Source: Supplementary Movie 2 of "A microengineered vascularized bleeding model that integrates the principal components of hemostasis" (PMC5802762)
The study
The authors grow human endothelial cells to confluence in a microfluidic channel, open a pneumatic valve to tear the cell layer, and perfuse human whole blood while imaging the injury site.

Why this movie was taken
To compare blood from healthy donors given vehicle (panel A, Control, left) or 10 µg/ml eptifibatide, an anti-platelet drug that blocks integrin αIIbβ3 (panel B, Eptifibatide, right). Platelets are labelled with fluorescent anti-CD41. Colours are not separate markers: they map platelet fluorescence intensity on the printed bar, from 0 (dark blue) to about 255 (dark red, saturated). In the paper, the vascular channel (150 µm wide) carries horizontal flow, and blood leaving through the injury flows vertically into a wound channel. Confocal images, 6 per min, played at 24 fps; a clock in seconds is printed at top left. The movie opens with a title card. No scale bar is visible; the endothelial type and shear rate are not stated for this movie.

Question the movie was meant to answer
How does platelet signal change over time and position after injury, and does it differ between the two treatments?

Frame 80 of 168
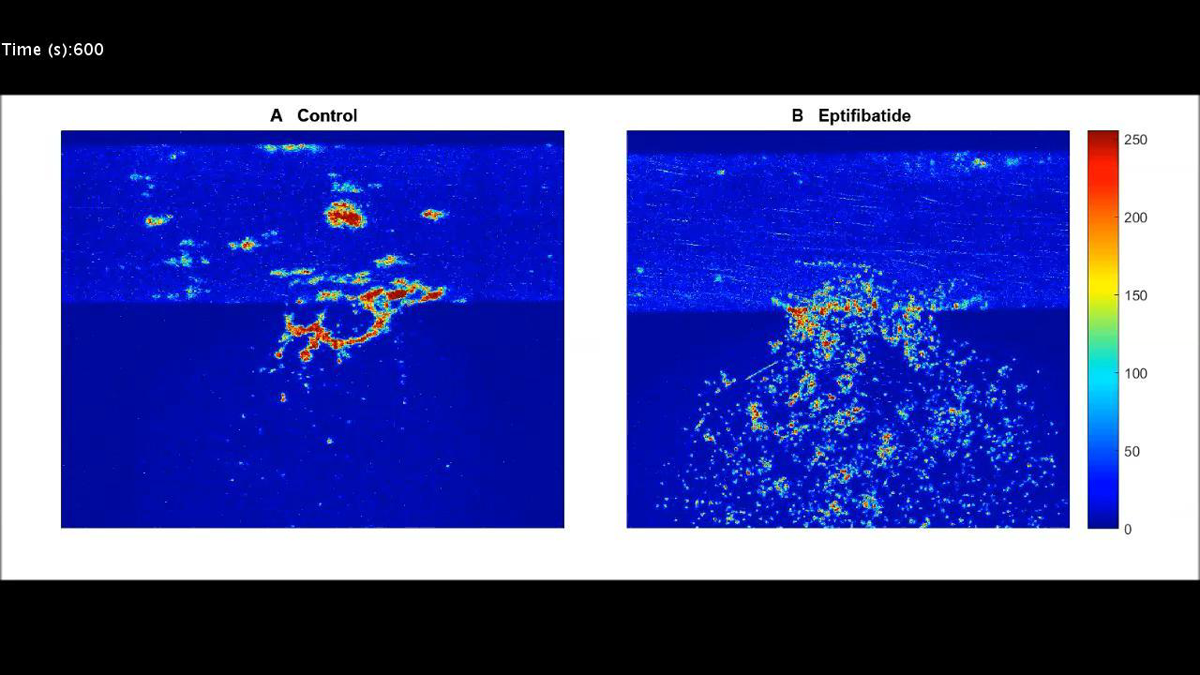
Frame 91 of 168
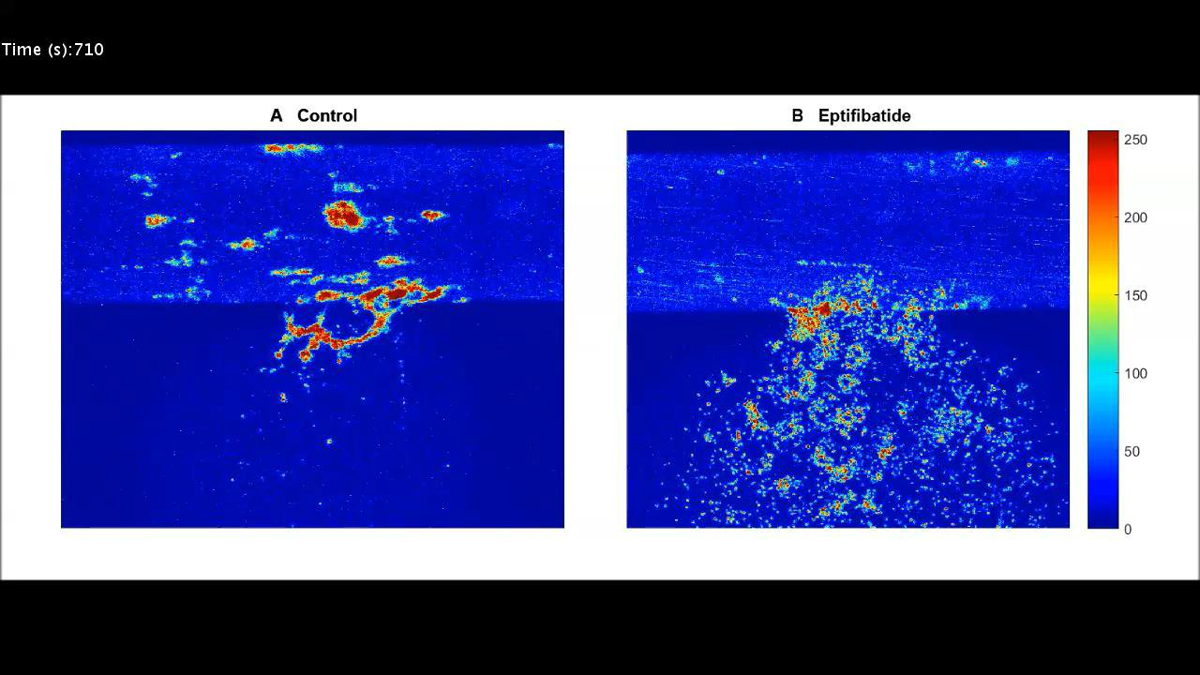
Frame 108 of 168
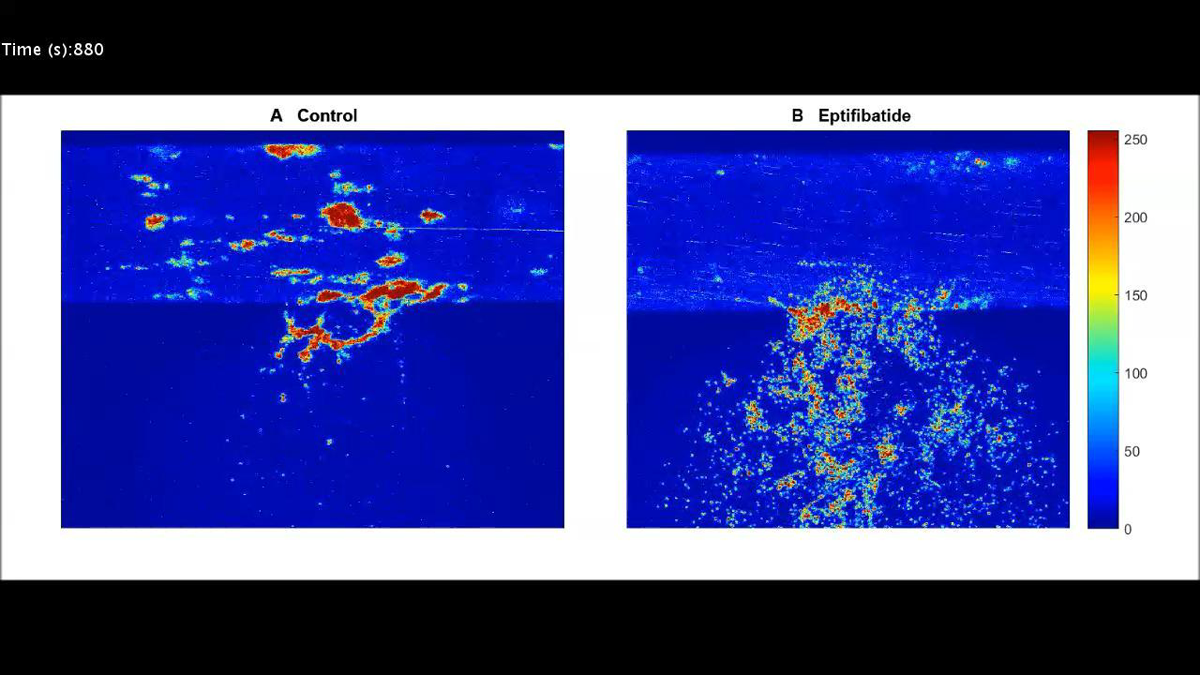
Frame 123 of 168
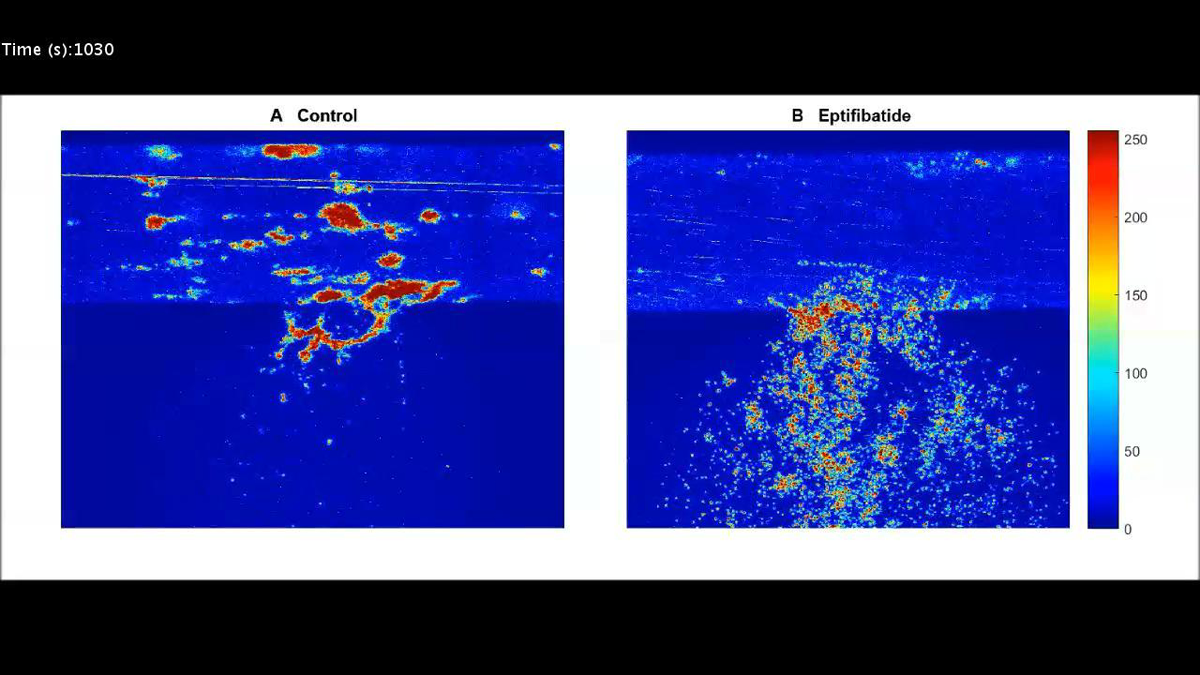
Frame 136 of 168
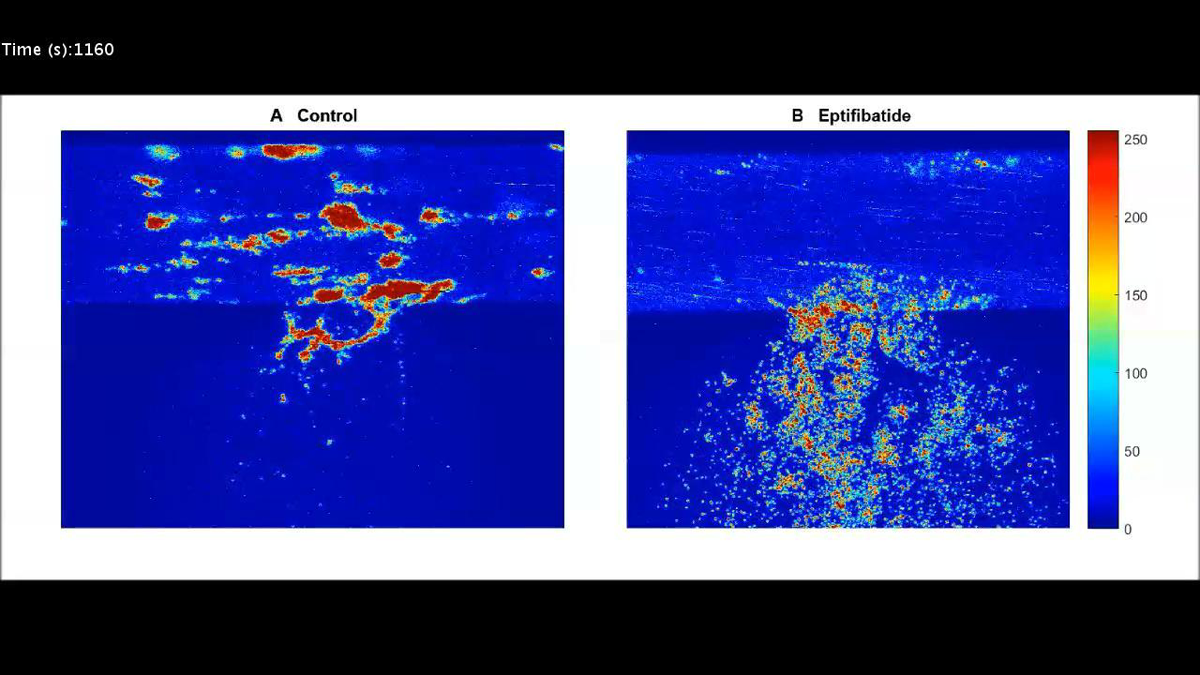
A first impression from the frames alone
Scattered clusters change quickly into a continuous axial column after minutes of slow growth. Seen: clusters stay separate through frame 86 and are still loosely spaced at frame 91. By frames 96–101 they form a dense ragged column, while the outer fan changes much less. The earlier notes report shorter streaks after about 800 s, close to this change. Inference: a local threshold may have been crossed, because slower outflow lets released agonists, thrombin or fibrin build up, which holds more platelets and slows outflow further. A batch of weakly held platelets sliding down from the mouth is an alternative.

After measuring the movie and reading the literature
Platelet column thickens in one brief step
In one recording of blood treated with an anti-platelet drug, platelets in the upper middle of the wound outflow thickened in one brief local burst and then almost stopped growing for a few minutes, before the flow of cells visibly faded, which does not look like the clot crossing a self-reinforcing threshold.

In the eptifibatide panel, platelets gather below the wound mouth as a fan with a denser central column. The first reader saw separate clusters become a column in frames 91-101 and suggested a feedback threshold. This rests on one run; the five other movies opened show no comparable local step, and only one of them is eptifibatide.

The step is real but narrower than described. With colours turned back into intensity and repeated images removed (102 distinct images in 148 frames), the upper and middle column grew at 0.56 units per frame, then 2.11 in frames 89-97, then 0.21 until frame 113. It peaks at frame 93 wherever the column box is placed and whether brightness is capped or not, at 2.1-2.5 times the next step; by net gain it is only 1.3 times. Of 12 tiles over the wound, the four column tiles peak at frames 93-95 and the other eight do not; the control panel shows nothing then. The lower column grew fastest only afterwards, and a patch spanning the column first appeared at frame 122, so "continuous by frame 101" is not right.

The threshold idea needs outflow to slow first and growth to stay fast. Neither was found. Moving cells per free area were 18.5 before the step and 16.0 during it, and fell to 10.1 and 7.3 only later. Growth of the stepped region dropped at once. The slide from the mouth fails too: no block moved 3 px and the mouth lost almost nothing. A chemical threshold without slower flow is untested, because fibrin and thrombin were not imaged.

The best reading, at about even odds, is a brief local burst of capture on and beside existing clusters while blood still flowed. The arrival itself was never caught. Against this reading, the column grew again in frames 113-133 when almost no moving cells were visible, and material coming into the focal plane remains possible. One cell-sized platelet ring was measured; leukocytes are shown in the wound in other runs, but none is labelled here.

The paper shows the final column (Fig. 2d), and its reviewer file plots averaged extravascular platelet density rising steadily with eptifibatide at five-minute spacing, too coarse for a step. The nearest other paper opened reports more leukocyte adhesion to platelets when this integrin is blocked. What is left as new is only the timing of one step in one run: modest interest.

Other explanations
1. Threshold/positive feedback from slower outflow (about 12%). For: outflow does fade afterwards, and the lower column speeds up after the step. Against: moving cells per free area had not fallen before the step (16.3, 18.4, 18.5 in the three windows before); long streaks per free area were highest just before (3.65±1.19, noisy); growth of the stepped region fell to 0.21 at once. Fibrin and thrombin are not imaged, so a chemical threshold without slower flow is untested.
2. Batch sliding from the mouth (about 5%). Against: mouth net gain 29,595, loss 14,657, against a column gain of 207,195; no displacement. Out-of-plane material not excluded.
3. Local rearrangement or cells moving into the focal plane (about 18%). For: rings change shape. Against: local loss only 33,791.
4. Artefact of focus, gain, saturation or repeats (about 3%). Against: fans, vessel and panel A unaffected; survives capping and removal of repeats.
5. Ordinary large fluctuation in steady growth (about 12%). For: 1.3 times the next step by net gain. Against: 2.1-2.5 times by the step statistic.

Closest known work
PMC5802762 (source, opened): nearest. Same run; shows the end state (Fig. 2d) and averaged extravascular platelet growth (Peer Review page 19). Left as new: only the within-run timing, one local step at frame 93 before visible outflow fades. PMC10443630 (opened in passages): nearest other paper; blocking αIIbβ3 with eptifibatide or tirofiban, or Glanzmann blood, raises leukocyte adhesion to collagen-bound platelets under flow. Same drug class; differs in flat collagen chamber, no wound outflow, no sudden platelet column in the passages read. PMC6828708, PMC13218622, PMC3880267, PMC9412763 (abstracts only, not opened): neutrophil-shaped flow, aggregation model in extravascular geometry, eptifibatide occlusion dosing, related bleeding chip; no local step in the abstracts.

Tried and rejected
Focus or gain jump (fans, vessel, panel A flat). Repeated frames (found, removed, step remains). Saturation (step remains with cap and area measures). Choice of box (4 shifted boxes and the whole column agree). Cluster sliding (cross-correlation with shift control: none). Mass loss at the mouth (none). Movie 7 and Movie 4 jumps as parallels (affect all wound thirds alike). Vessel streak length as a velocity proxy (too few detected to use). Flow slowing before the step (not seen per free area).

